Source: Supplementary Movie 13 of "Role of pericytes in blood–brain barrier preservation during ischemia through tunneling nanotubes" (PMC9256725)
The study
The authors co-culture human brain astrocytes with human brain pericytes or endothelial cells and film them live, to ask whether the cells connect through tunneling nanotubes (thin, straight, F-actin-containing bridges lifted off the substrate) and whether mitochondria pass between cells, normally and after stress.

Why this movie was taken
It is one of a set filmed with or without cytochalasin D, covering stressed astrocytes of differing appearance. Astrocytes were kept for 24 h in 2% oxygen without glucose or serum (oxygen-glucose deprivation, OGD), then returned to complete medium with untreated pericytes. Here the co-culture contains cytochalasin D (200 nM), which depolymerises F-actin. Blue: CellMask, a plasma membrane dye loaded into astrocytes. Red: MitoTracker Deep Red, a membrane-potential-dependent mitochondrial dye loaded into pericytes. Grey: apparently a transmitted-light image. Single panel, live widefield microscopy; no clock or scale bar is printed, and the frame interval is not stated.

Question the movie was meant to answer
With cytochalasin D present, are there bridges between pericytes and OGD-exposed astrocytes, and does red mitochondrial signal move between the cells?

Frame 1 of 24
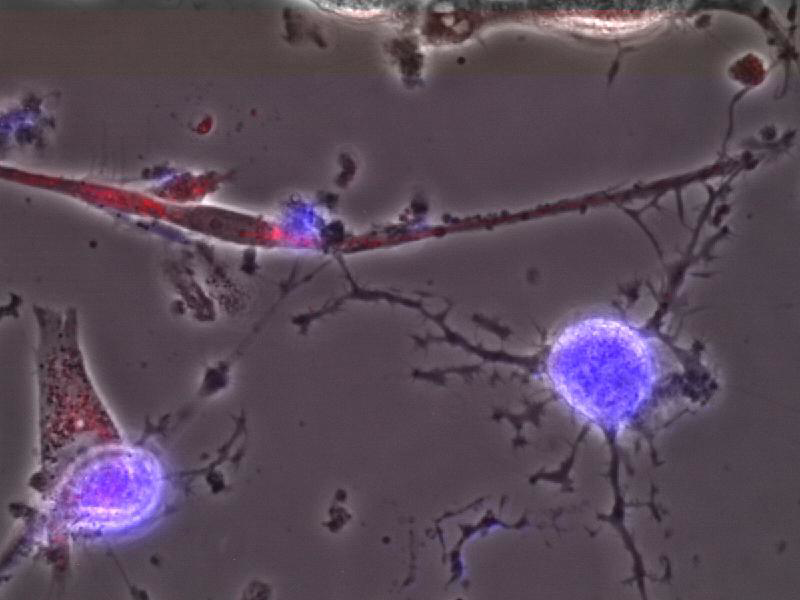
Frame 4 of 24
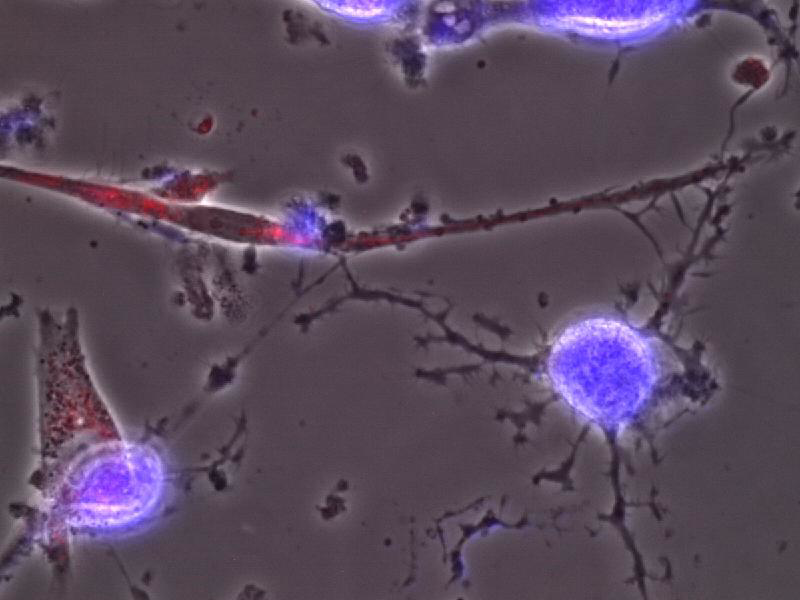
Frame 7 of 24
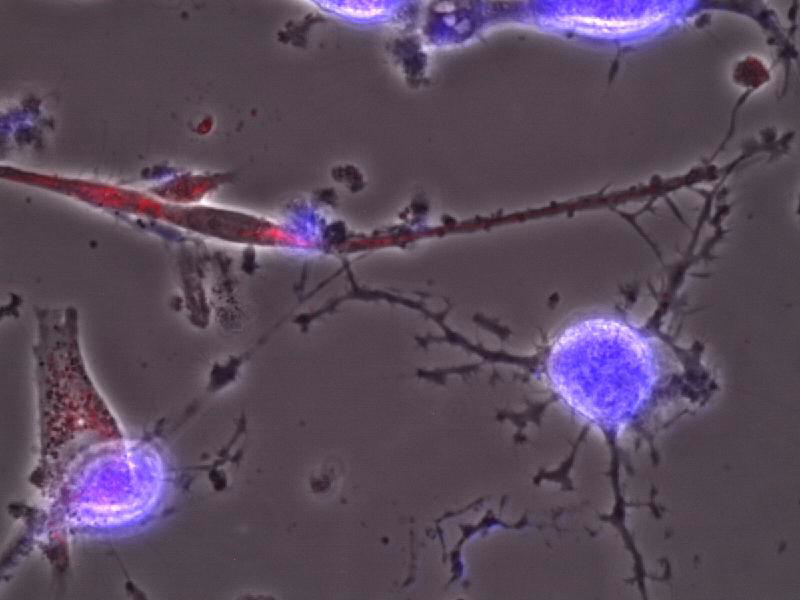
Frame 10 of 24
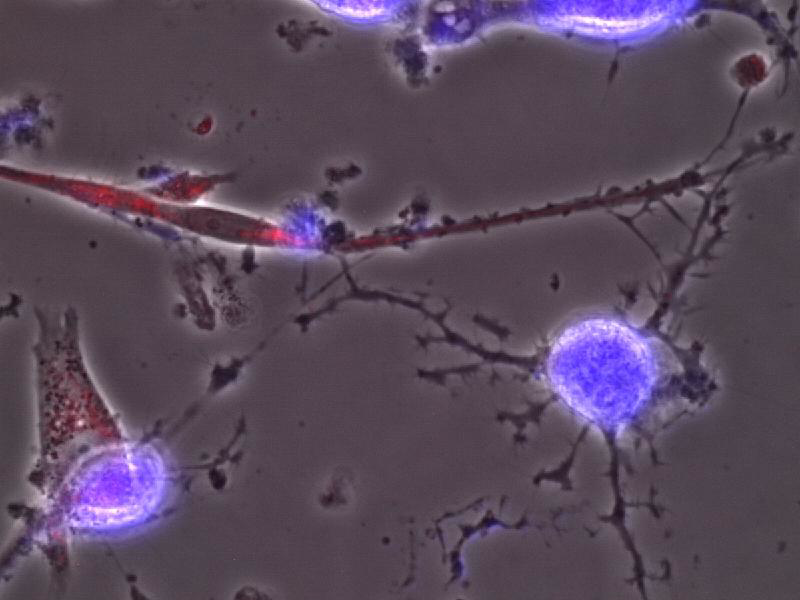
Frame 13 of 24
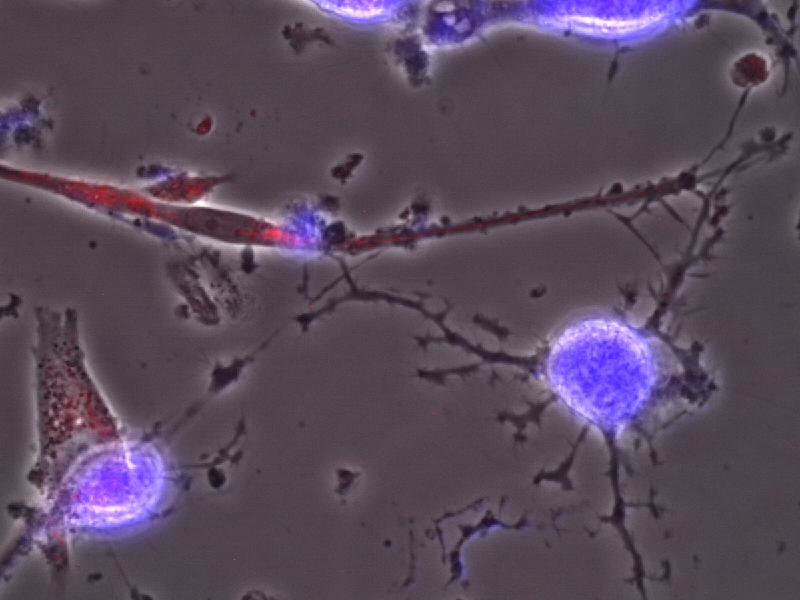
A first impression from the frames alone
Swellings on the strand move as one tensioned line, not as separate cargoes. Seen: the large swelling and the smaller thickening shift the same way in the same intervals (mainly frames 1-4, slightly around 14-17) and keep nearly the same spacing, while the large swelling elongates along the strand and the fork slides. Neither shows clear MitoTracker. Inference: the strand is pulled, or its membrane slides, as a unit. This matters because a moving bulge on a nanotube-like link is often read as organelle transport, and here motion continues in an F-actin drug. The force could come from residual actomyosin, membrane tension, microtubules or movement of an anchor.

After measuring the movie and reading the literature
Two swellings drift together with their cell body
On one thin cell strand in an actin-drug culture, two swellings creep outward together while the cell body behind them moves the same way by about half as much and beads ahead of them close in, so the strand shortens in one stretch and does not slide as one rigid line.

This is one strand in one movie, and the tests that would show tension (laser cut, membrane bleach, labelled actin or tubulin) do not exist here. What follows is motion, not mechanism.

The strand runs from beside a rounded astrocyte toward processes near the spindle pericyte. After correction for drift, the two swellings the first reader named do move together: 12 and 15 px over the movie, in two shared bursts (frames 1-4 and 14-18) with a shared pause. Step correlation is 0.78, unmatched by 20,000 shuffles or by any circular shift. In the quiet frames 6-14 it is only 0.17, so the claim rests on two bursts. Spacing changes by about 3 px while the large swelling lengthens from 29 to 41 px, and neither carries red signal above background.

The wider claim, that the strand moves as one line, fails. Two fainter beads further out behave differently. In frames 4-12 the nearer one moves 8.5 px back toward the swelling while the swelling advances 4 px, and the second closes on the first. Later the nearer bead moves forward again and the gap partly reopens.

A check made on review changes the picture: the astrocyte body behind the strand also moves forward, about 6 px, while the other astrocyte stays still. Movement of an anchor, listed by the first reader as one possibility, is therefore real and may account for part of the drift. Yet displacement grows outward, 6, 10 and 13 px from body to swelling, which fits a pull from ahead better than a push from the cell. Timing agreement between body and strand is modest (0.35-0.48).

The best reading is that a stretch ahead of the swelling shortens and draws the swelling, thickening and cell body toward it, as the far attachment changes: the strand touches an arm of the other astrocyte from about frame 9 and a fork prong later pulls away. The fork stub reverses during the second burst, so it is not simply towing. Body migration, a reeling varicosity and microtubule-driven bulk flow remain open.

Nothing shows that the drug matters. Without it, movie 10 has knobs moving in a graded pattern with one jumping alone, and movie 11 has one cluster moving while a thickening stays; neither cleanly repeats the paired drift. The paper shows this field in Fig. 5 A4 with the strand unmarked, and counts as nanotubes only F-actin-positive lifted structures. Slow bulk motion in neurites is the nearest known result. The value is a caution: moving bulges alone do not show organelle transport.

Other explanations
1. Movement of the astrocyte body carries the strand. About 20%. For: the body moves about 6 px the same way with similar timing, the other astrocyte does not. Against: swellings move twice as far.
2. The swelling is a contractile or adhesive varicosity that advances and reels in distal strand. About 15%; a form of the best explanation. For: it lengthens, its area rises 23%. Not separable without labels.
3. Microtubule-based bulk translocation. Not separable; the speed estimate, about 10-15 um/h, lies inside the 1-100 um/h given in PMC5544698. Overlaps the above.
4. Independent organelle cargo. About 5% for the pair; the distal beads could still be cargo. Unlabelled cargo other than pericyte mitochondria is not excluded.
5. Drift, focus or tilt artefact. Under 5%: specks move about 1 px, and tilt cannot shorten swelling-bead while bead-fork lengthens (46 to 60 px, frames 1-8).
6. Sideways swing of the distal segment contributes (10.8 px sideways) but does not give the swelling's forward motion.

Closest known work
Nearest: PMC5544698 (passages opened). Same: phase-dense objects in a thin process move slowly and coherently, in bulk. Differs: growing neurites with labelled microtubules, no actin drug. Left as new: one stressed-astrocyte strand where beads ahead move back toward an advancing swelling.
PMC5478281 (passages opened): tensed axons zip and unzip, and cytochalasin B favours zippering, consistent with lower tension. Same: mobile junctions of thin processes. Differs: axons, no paired swellings.
PMC9551289 (passages opened): HEK293 nanotubes are elastic and under membrane tension. Differs: no moving swellings in the passages read.
PMC7018976, PMC11900186, PMC6334941 (openings only): bead shapes, tension-driven bulging, particle mobility on membrane tubes.

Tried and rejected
Rigid one-line motion: rejected by the distal beads. A fixed cell-body anchor: rejected, the body moves about 6 px. Stage drift: rejected by specks and the still second astrocyte. Pericyte mitochondria in the swellings: no red above background, with a positive control. Discarded: fork-to-bead lengths after frame 8, where the traced path jumps onto the astrocyte arm; bead 2 in frames 22-23, a tracking failure; movie 11 templates after about frame 40. Exact frame interval not recovered.

